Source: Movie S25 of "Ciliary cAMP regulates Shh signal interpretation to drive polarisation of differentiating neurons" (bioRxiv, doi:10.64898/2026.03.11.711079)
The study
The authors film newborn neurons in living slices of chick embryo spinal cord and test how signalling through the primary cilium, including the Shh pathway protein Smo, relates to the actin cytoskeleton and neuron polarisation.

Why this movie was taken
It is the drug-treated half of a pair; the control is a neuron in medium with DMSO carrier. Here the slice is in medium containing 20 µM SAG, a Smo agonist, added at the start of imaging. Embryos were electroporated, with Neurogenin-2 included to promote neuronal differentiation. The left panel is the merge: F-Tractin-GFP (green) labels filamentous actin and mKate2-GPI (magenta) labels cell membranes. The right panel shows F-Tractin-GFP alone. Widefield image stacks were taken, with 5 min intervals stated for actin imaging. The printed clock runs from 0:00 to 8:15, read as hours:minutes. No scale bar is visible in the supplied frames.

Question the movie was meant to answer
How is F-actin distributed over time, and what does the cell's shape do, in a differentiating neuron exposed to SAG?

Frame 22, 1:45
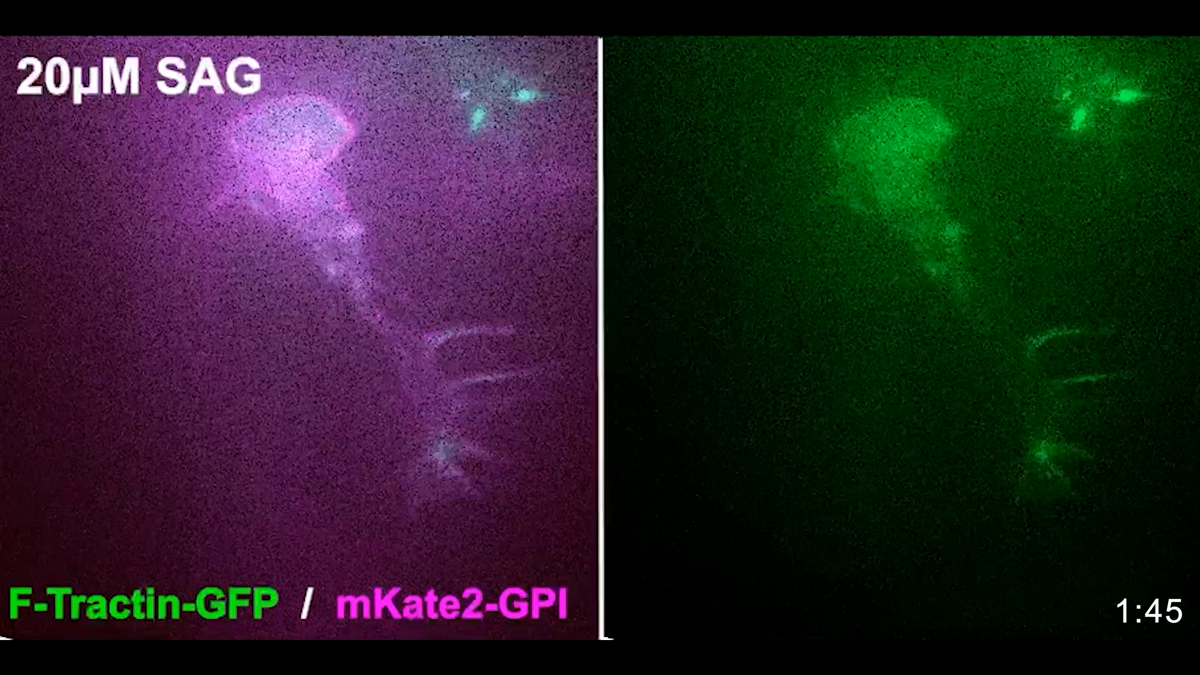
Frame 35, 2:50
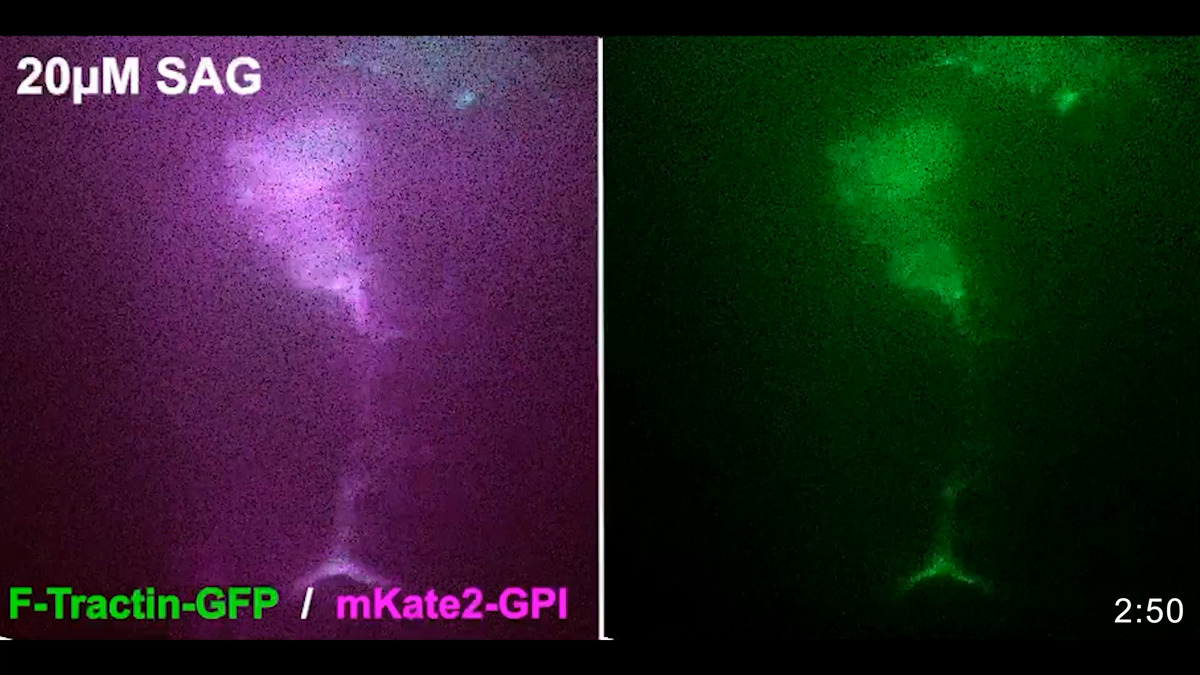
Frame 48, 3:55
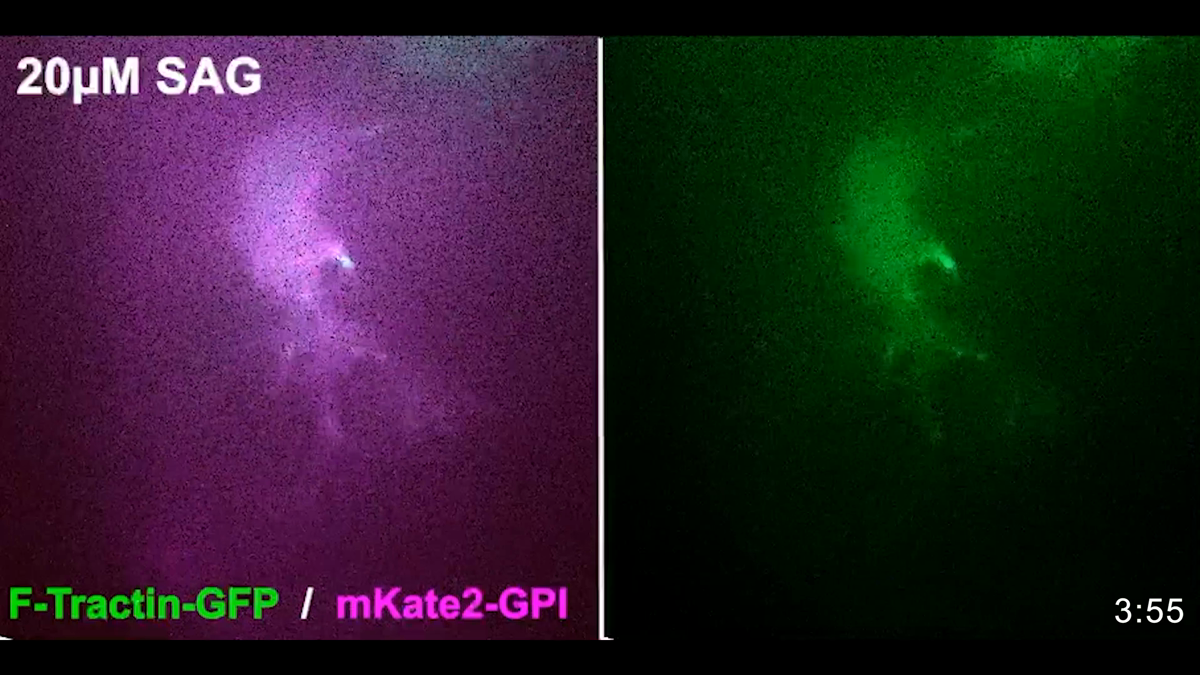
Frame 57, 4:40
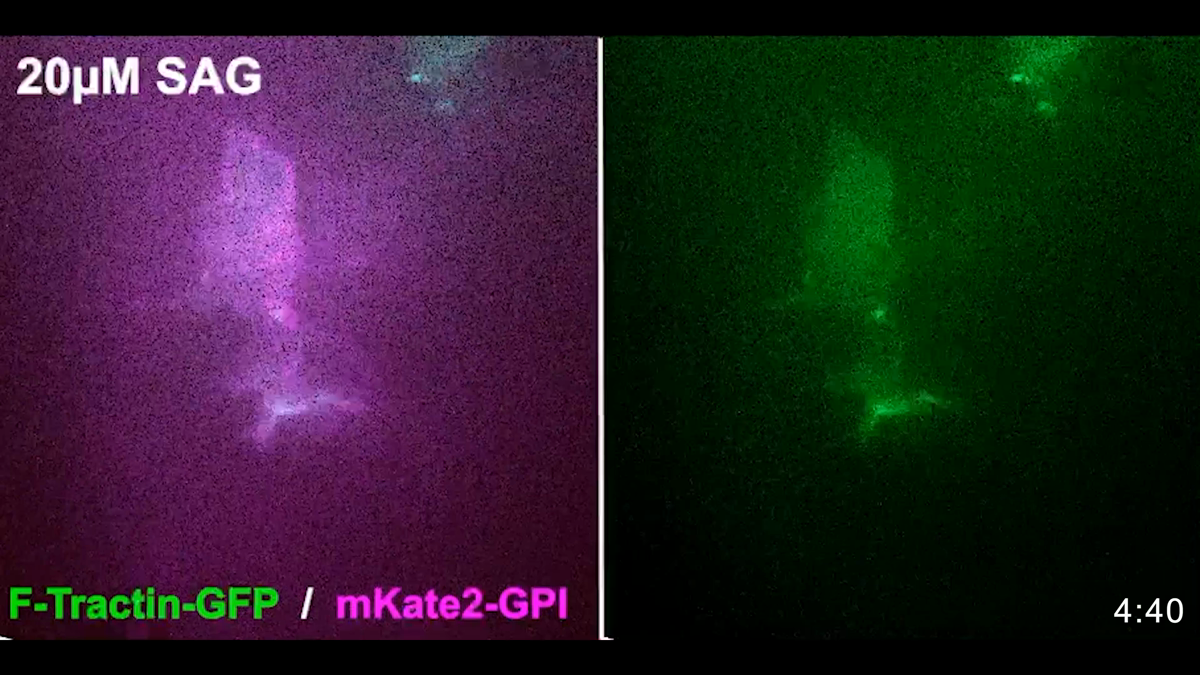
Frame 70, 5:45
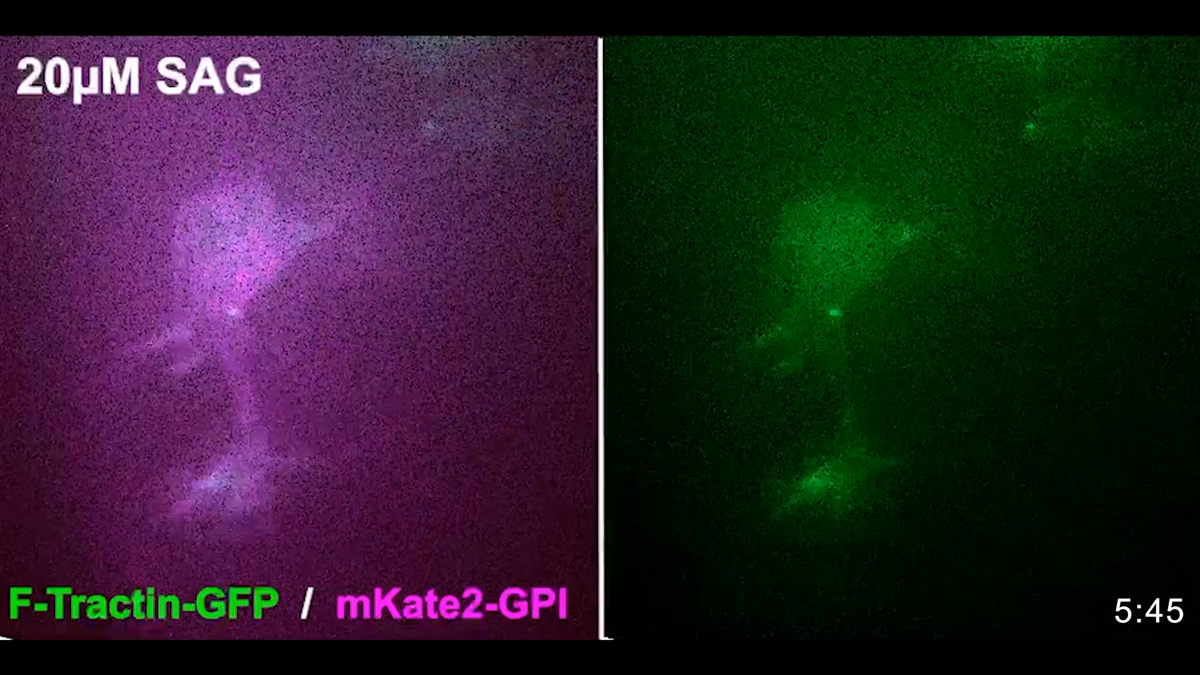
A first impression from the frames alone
New actin sites on the shaft and flank appear before the first growth cone collapses. Seen: a focus forms on the shaft at about 2:55 and becomes a long side branch by 3:15 to 3:20. A second focus lights up on the flank by 3:30. Only afterwards, from 3:40, does the growth cone lose its last focus and the tip step back. The order fits competition for actin, regulators or membrane, and argues against the rival sites simply using material freed by the collapse. Causality is inference: growth cone side arms were already shrinking from 2:50, so a failing cone could have released inhibition of the other sites.

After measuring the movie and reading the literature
New actin spots precede a neuron process collapsing
In one drug-treated newborn neuron, an actin-rich spot brightened on the cell body 10 to 15 minutes before its leading process lost its tip actin and retracted, but only 1 of 6 such brightenings in that cell was followed by collapse, so neither competition nor a trigger is shown.

Two limits come first. Nothing in these movies perturbs a focus, so cause is untested. And the base-rate test went against a link: in this cell 1 of 6 comparable brightenings of body actin was followed by collapse within 15 min, and 1 of 3 tip losses was preceded by one.

What is seen is one event in one SAG-treated neuron. Its leading process stalls, then withdraws. Actin at the body flank goes from 29 at 3:20 to 59 at 3:30 and 88 at 3:35; the tip holds at 65-82 from 3:20 to 3:35, then falls to 20 and 4, with membrane signal. The tip moves back from y 579 to 442 in 20 min, without a brightness jump. The flank therefore did not wait for material from the abrupt collapse, though the cone was narrowing from 3:20.

Much of the first account needs correcting. The shaft already carried two foci at 2:00 and a growth-cone-like swelling to 2:40 while the tip advanced. Advance stopped by about 2:30, before the 2:55 focus. Side arms narrowed from 3:20, not 2:50. The shaft branch did not win: it was bright when the cone was bright and faded before it (r = +0.83), perhaps partly leaving focus.

Other movies give one cell each. In GPR161 RNAi a middle focus rises about 15-20 min before the left tip declines. Three of three control cells opened carry shaft foci or side branches without collapse. After CALI, foci fade before collapse with no obvious rival.

I favour an unstable neuron that keeps making foci, one of which happened to precede this retraction (about 65%). A somatic actin burst tied to retraction is next (about 18%); competition is about 8%.

The nearest paper opened, PMC13538037, reports perisomatic actin waves accompanying neurite retraction in cortical neurons and rejects a simple tug-of-war. What remains new is a single timed example in a Smo-agonist-treated spinal neuron. The source paper describes multiple unstable projections from body aggregates (25/30 SAG cells) and pictures this cell in Figs 5B' and S6B', with the branch arrowed while the cone is bright, but I found no order or lag. The two figures print '2h 00min' on different frames: S6B' matches movie time 2:00, Fig 5B' matches 3:00. The useful next step is timing body rises against tip loss in the cells already filmed.

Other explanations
(a) A somatic actin burst accompanies or triggers retraction of existing processes (about 18%). For: 10-15 min lead here; about 15-20 min in S23 left process; branch and cone both fade; a new cone forms near the body at 4:15-4:30. Against: 5 of 6 comparable rises without collapse; Arp2/3 and myosin untested; published wave rate is 2.6 per h in another cell type.
(b) Competition for actin, regulators or membrane (about 8%). For: flank up, then tip down. Against: tip and branch rise and fall together (r = +0.83); shaft sites coexist with an advancing tip here and in control cells; no pool was measured.
(c) The failing cone releases inhibition of other sites (about 6%). For: stall by 2:30 and narrowing from 3:20 precede the flank peak. Against: shaft activity at 2:00-2:25 precedes the stall.
(d) Focus or tissue movement produces the loss (about 3%; a plausible part of the branch's fading). For: diffuse arm at 3:45-4:10. Against: the shaft end moves back over several frames in both channels.
Seen to be wrong for onset: the flank lighting up only on material freed by the abrupt collapse, since it reached 88 at 3:35 with the tip still at 69. Material freed by the earlier narrowing of the cone (from 3:20) is not excluded.

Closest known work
Nearest: PMC13538037 (opened; Nature 2026). In mouse cortical neurons, in slices and culture, perisomatic actin waves accompany neurite retraction, then one neurite receives the wave and extends; it says oscillatory growth is inconsistent with a simple tug-of-war. Same: body actin rises around a retraction, then a new process forms. Differs: cell type, no SAG, many cells, 2.6 waves per h.
PMC5741660 (passages opened): actin waves from the neurite base cause transient cone retraction of 15-20 um. Differs: the wave reaches the cone; our flank focus stays on the body.
PMC3911915 (passages opened): tubulin-competition model; growth of one branch with retraction of others. Differs: other resource, no actin timing.
Left as new: one timed example in a Smo-agonist-treated chick spinal neuron, with one compatible GPR161-knockdown cell.
Not opened, abstract only: PMC4805541, PMC8714070, PMC3240471, PMC3705140, PMC9638849, PMC6584357.

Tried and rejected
First background-subtraction run printed nothing; replaced by a check. The tipR column in a check is contaminated by the magenta caption; replaced by ring values. The fixed flank box in a check includes body edge and shows high values (86-98 at 2:45-3:05) that do not single out 3:30; tracked positions are clearer but hand-chosen, so an automated body focus was run and it weakened the claim. Lagged tip-branch correlations (0.82 at -2, 0.83 at 0 and +1) do not show which leads. The 0:40 retraction follows an already visible body spike but no automated rise of 15 within 15 min, so the 'first leading process' is really a second one. The 7:20-7:30 retraction has no such body rise, and its large side branch appears after tip loss. The S23 right tip measure locks onto caption text from frame 106 and was discarded. Automated S24 foci include cone and body texture and were used only for persistence beside an advancing tip.

